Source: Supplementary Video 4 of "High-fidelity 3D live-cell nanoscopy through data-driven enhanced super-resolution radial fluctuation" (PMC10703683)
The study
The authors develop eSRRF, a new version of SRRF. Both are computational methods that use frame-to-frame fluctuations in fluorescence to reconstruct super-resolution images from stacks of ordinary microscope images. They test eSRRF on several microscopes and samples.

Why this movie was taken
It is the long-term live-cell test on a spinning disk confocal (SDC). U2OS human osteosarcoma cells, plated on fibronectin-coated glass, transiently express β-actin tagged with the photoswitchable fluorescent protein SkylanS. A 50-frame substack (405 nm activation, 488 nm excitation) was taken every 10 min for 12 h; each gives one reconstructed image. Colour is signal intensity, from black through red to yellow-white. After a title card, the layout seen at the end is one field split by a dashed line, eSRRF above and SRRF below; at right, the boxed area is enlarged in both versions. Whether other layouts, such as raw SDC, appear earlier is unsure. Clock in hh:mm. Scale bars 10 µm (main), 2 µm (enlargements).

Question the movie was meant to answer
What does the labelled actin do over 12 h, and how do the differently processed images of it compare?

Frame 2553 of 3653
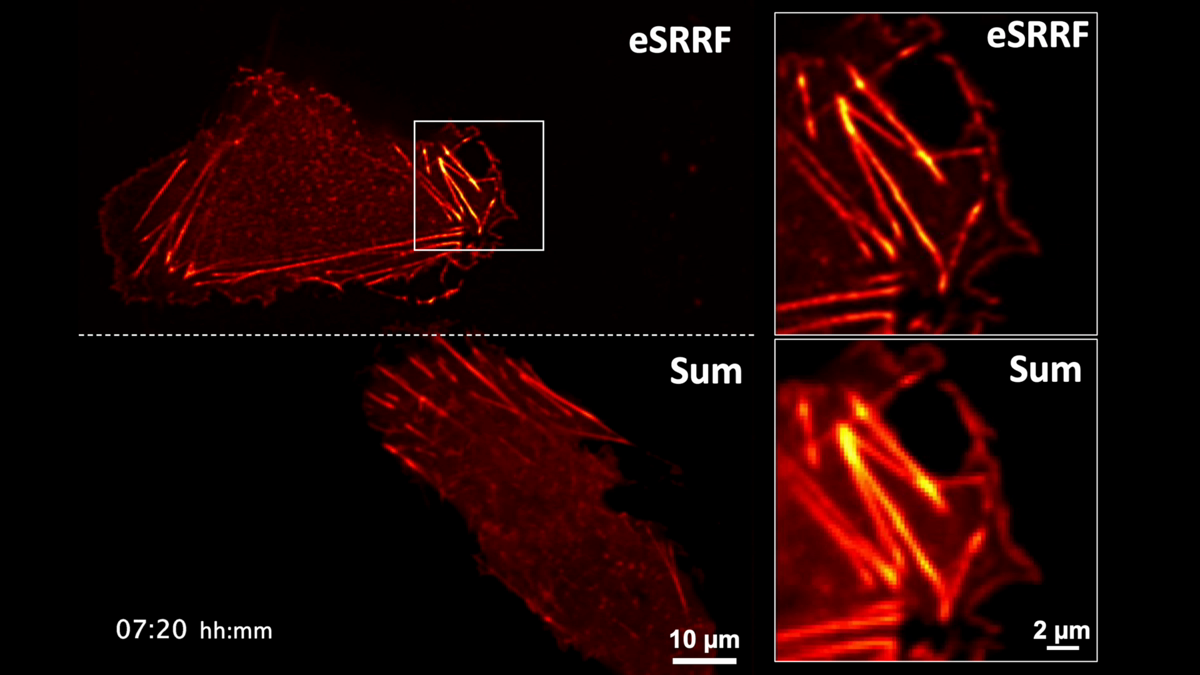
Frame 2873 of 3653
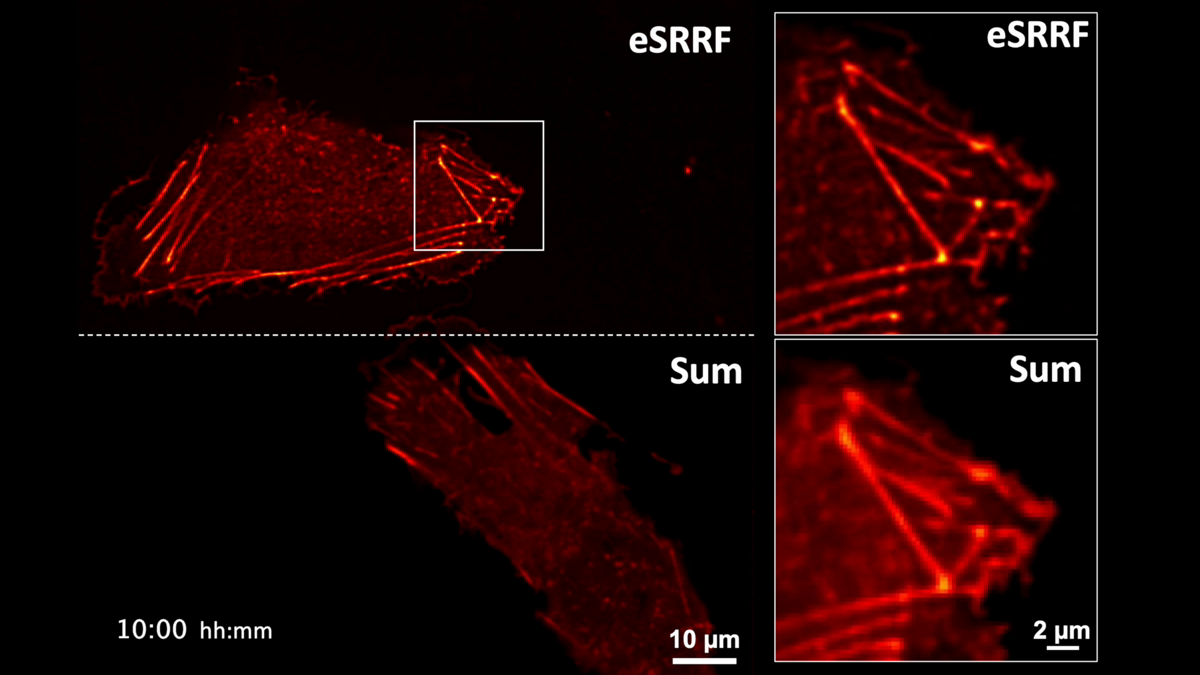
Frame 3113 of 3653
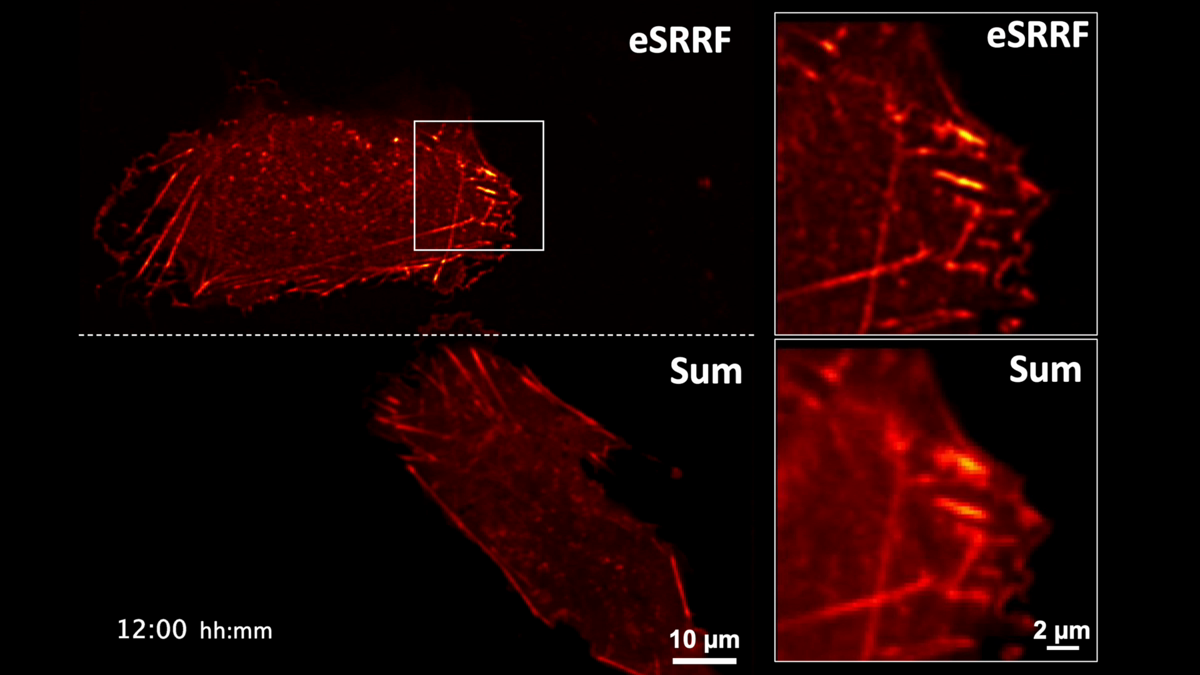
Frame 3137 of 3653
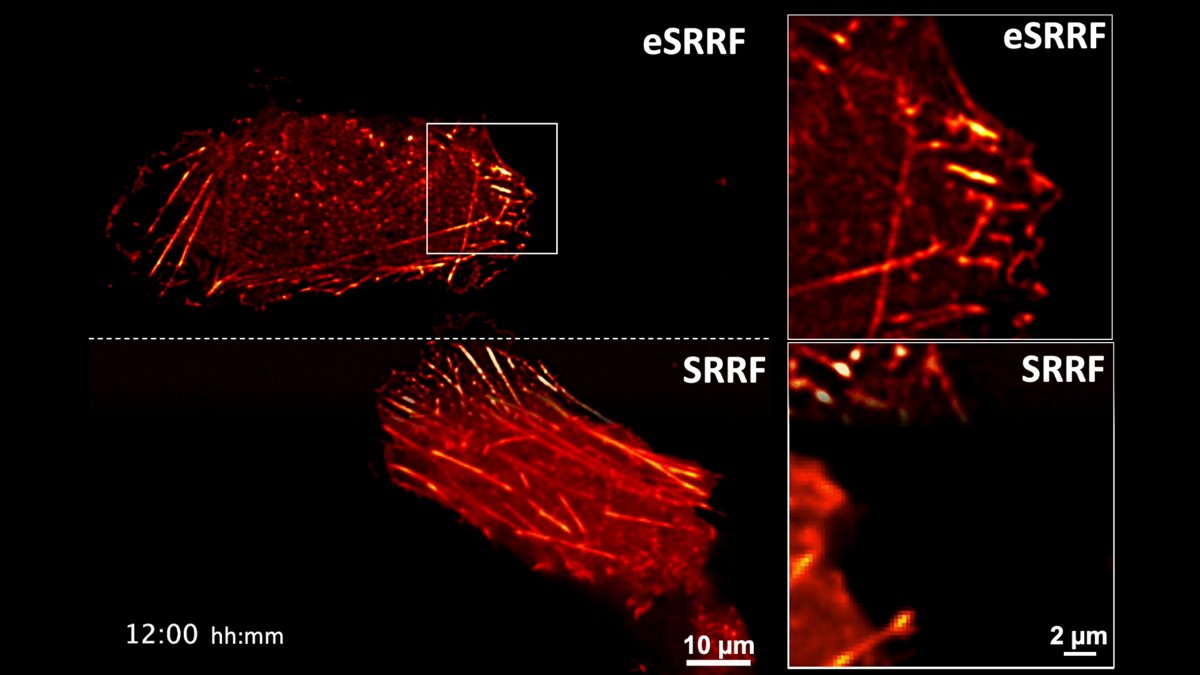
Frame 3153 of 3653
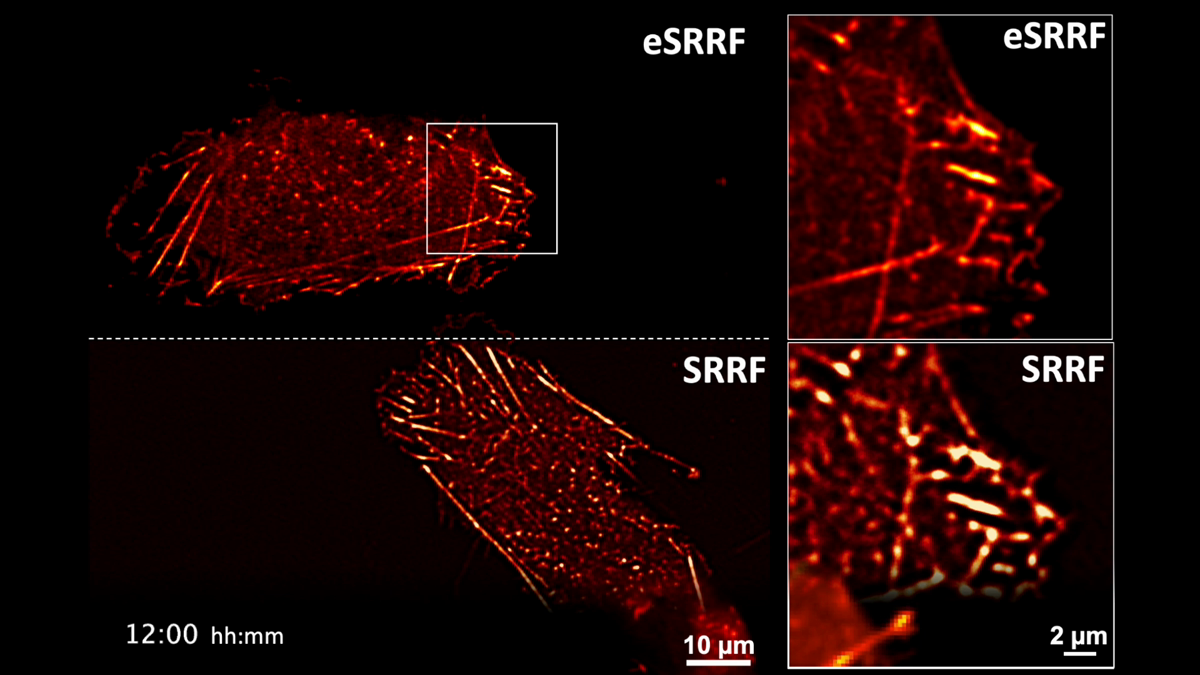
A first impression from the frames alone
A bundle is bent at a mid-length node before it disappears, then the corner is rebuilt from outward bundles and a crossing strand. Seen: at 10:00 the diagonal bundle is straight and joins a zigzag of strands with shared vertices. At 10:20 side strands meet it part-way along, it is thin and bent by 10:40 according to the notes, and it is gone by 11:20. By 12:00 short, very bright bundles point outward in front of a crossing strand. Both reconstructions and the sum agree. Established: dorsal fibres coupled to transverse arcs occur in U2OS cells. Inference: side pull at the node may have carried load to new adhesions and destabilised the old fibre, so the node may be the switch between two force layouts. Late fibres are usually described as maturing from dorsal fibres and arcs; this looks like the reverse order.

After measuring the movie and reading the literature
A straight fading actin cable loses halves unequally
In one corner of one cell, an actin cable that had already faded for an hour was joined or crossed part-way along by side strands; it stayed straight rather than bending, then the half beyond the meeting point vanished 10 to 20 minutes before the rest, while outward cables said to replace it were already there.

The tests that would decide the cause (traction, myosin, adhesion markers, a z-stack, images seconds apart) cannot be run on this movie. Everything below concerns one fibre in one cell, with three sister bundles for comparison.

The first reader described an actin bundle bent at a mid-length node by side strands, then lost and replaced by outward bundles and a crossing strand, and proposed that side pull switched the force layout.

Most of the scenery is real, and plain Sum and eSRRF agree. At 10:00 a straight bundle about 11 µm long joins a zigzag. From 10:30 one bright crossing sits about half-way along. The bundle is at null level by 11:20. A crossing strand is detectable from 11:40.

The bend is not seen: 0 of 3 time points before the loss exceed about 0.12 µm, much like the range before any node, while added bends of 0.2-0.5 µm were recovered. A smaller bend is not excluded. The apparent corner at 11:00 arises because the lower half has gone and the upper half runs into a side strand.

The order also differs. Lower-half contrast was stable until about 9:00 and lost about 70% by 10:20, before the single node, with cytoplasmic signal steady. Two outward foci were visible before the loss; they brightened afterwards rather than appearing in its place. None of three sister bundles showed a comparable mid-length node before fading, so a node is not needed for loss.

One detail survives: at 11:00 the lower half is at null while the upper half is clearly present. It is strong at one time point and weak at 11:10. Against giving the node a causal role, the lower half had been declining relative to the upper for over an hour before it, and one of three sisters may have lost one half first without a node. Whether strands touch or only overlap is undecided; a faint X-shaped continuation is visible at 10:40-10:50.

The best explanation is ordinary disassembly in a remodelling fan (about 65%; inference). The nearest paper opened, PMC4714978, describes connected fibre networks in these cells and loss of poorly tensed fibres with their adhesions. Spontaneous local failure is also known (PMC3749209). Load transfer is not excluded, but nothing measured favours it.

The source paper's Fig. 3e shows 'actin bundles connecting and detaching' in this same corner, apparently at about 7:40-8:00. The kind of event is therefore reported, though not this sequence. I score it low.

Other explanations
(1) Side pull at the node moved load to new adhesions and destabilised the fibre (reader's view), about 8%. For: strands meet the fibre; at 11:00 the remaining half runs into a side strand. Against: no bend above about 0.2 µm, fading and relative lower-half decline precede the single node, outward foci precede the loss, 3 of 3 sisters fade without a node. Side strands touched the fibre's upper part from 9:50 or earlier, and a taut fibre under weak pull may not visibly bend, so it is not excluded. The needed test (traction, zyxin at seconds) cannot be run.
(2) A strain-site break near the node with failed repair (PMC3749209), about 10%. For: lower half falls to null between 10:50 and 11:00. Against: whole-length fading first; no recoil seen; 10-min sampling cannot resolve it.
(3) Strands overlap without touching, so the boundary at the crossing is coincidence, or a local focus change, about 15%. For: a faint X-shaped continuation at 10:40-10:50, weak (1.1 robust s.d., eSRRF only). Against: remaining half ends near the crossing; the adjacent V arm stays sharp. No z-stack, so contact cannot be tested.
(4) Reconstruction artefact, under 2%: Sum shows the same.

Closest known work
Nearest: PMC4714978 (Tojkander 2015; passages read). Same: U2OS cells, actin fibres joined in a network with connection points, selective loss of some fibres with their adhesions. Differs: markers, traction and ablation; follows maturation to ventral fibres; no half-first loss at a crossing in the passages read. Left as new: only that one fibre's far half was lost first with a boundary near a crossing.
PMC3749209 (passages read): spontaneous thinning and breaks in mouse fibroblast stress fibres; 2-5 µm sites, under a minute, zyxin/paxillin. Differs: not tied to a crossing.
PMC10703683 Fig. 3e (opened): bundles connecting and detaching in this corner, earlier.
PMC7877910, PMC3718327, PMC4352062: titles and openings only.

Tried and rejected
Bend measurement with injected-bend control: no bend. Free ridge tracing from 11:00 on jumps to other structures, so its kinks there were discarded. The 99th percentile is set by white label text. Phase correlation is dominated by fixed labels; local landmarks moved no more than about 0.4 µm instead. Angular scan past the diagonal: inconclusive. Crossing strand at x about 83 px (11:40) and 113-126 px (11:50): one moving strand or two cannot be told. Sister S3 halves disagree between eSRRF and Sum because neighbours lie within the side windows, so its half order was not counted. The claim that the node causes the half-loss was dropped after checks.

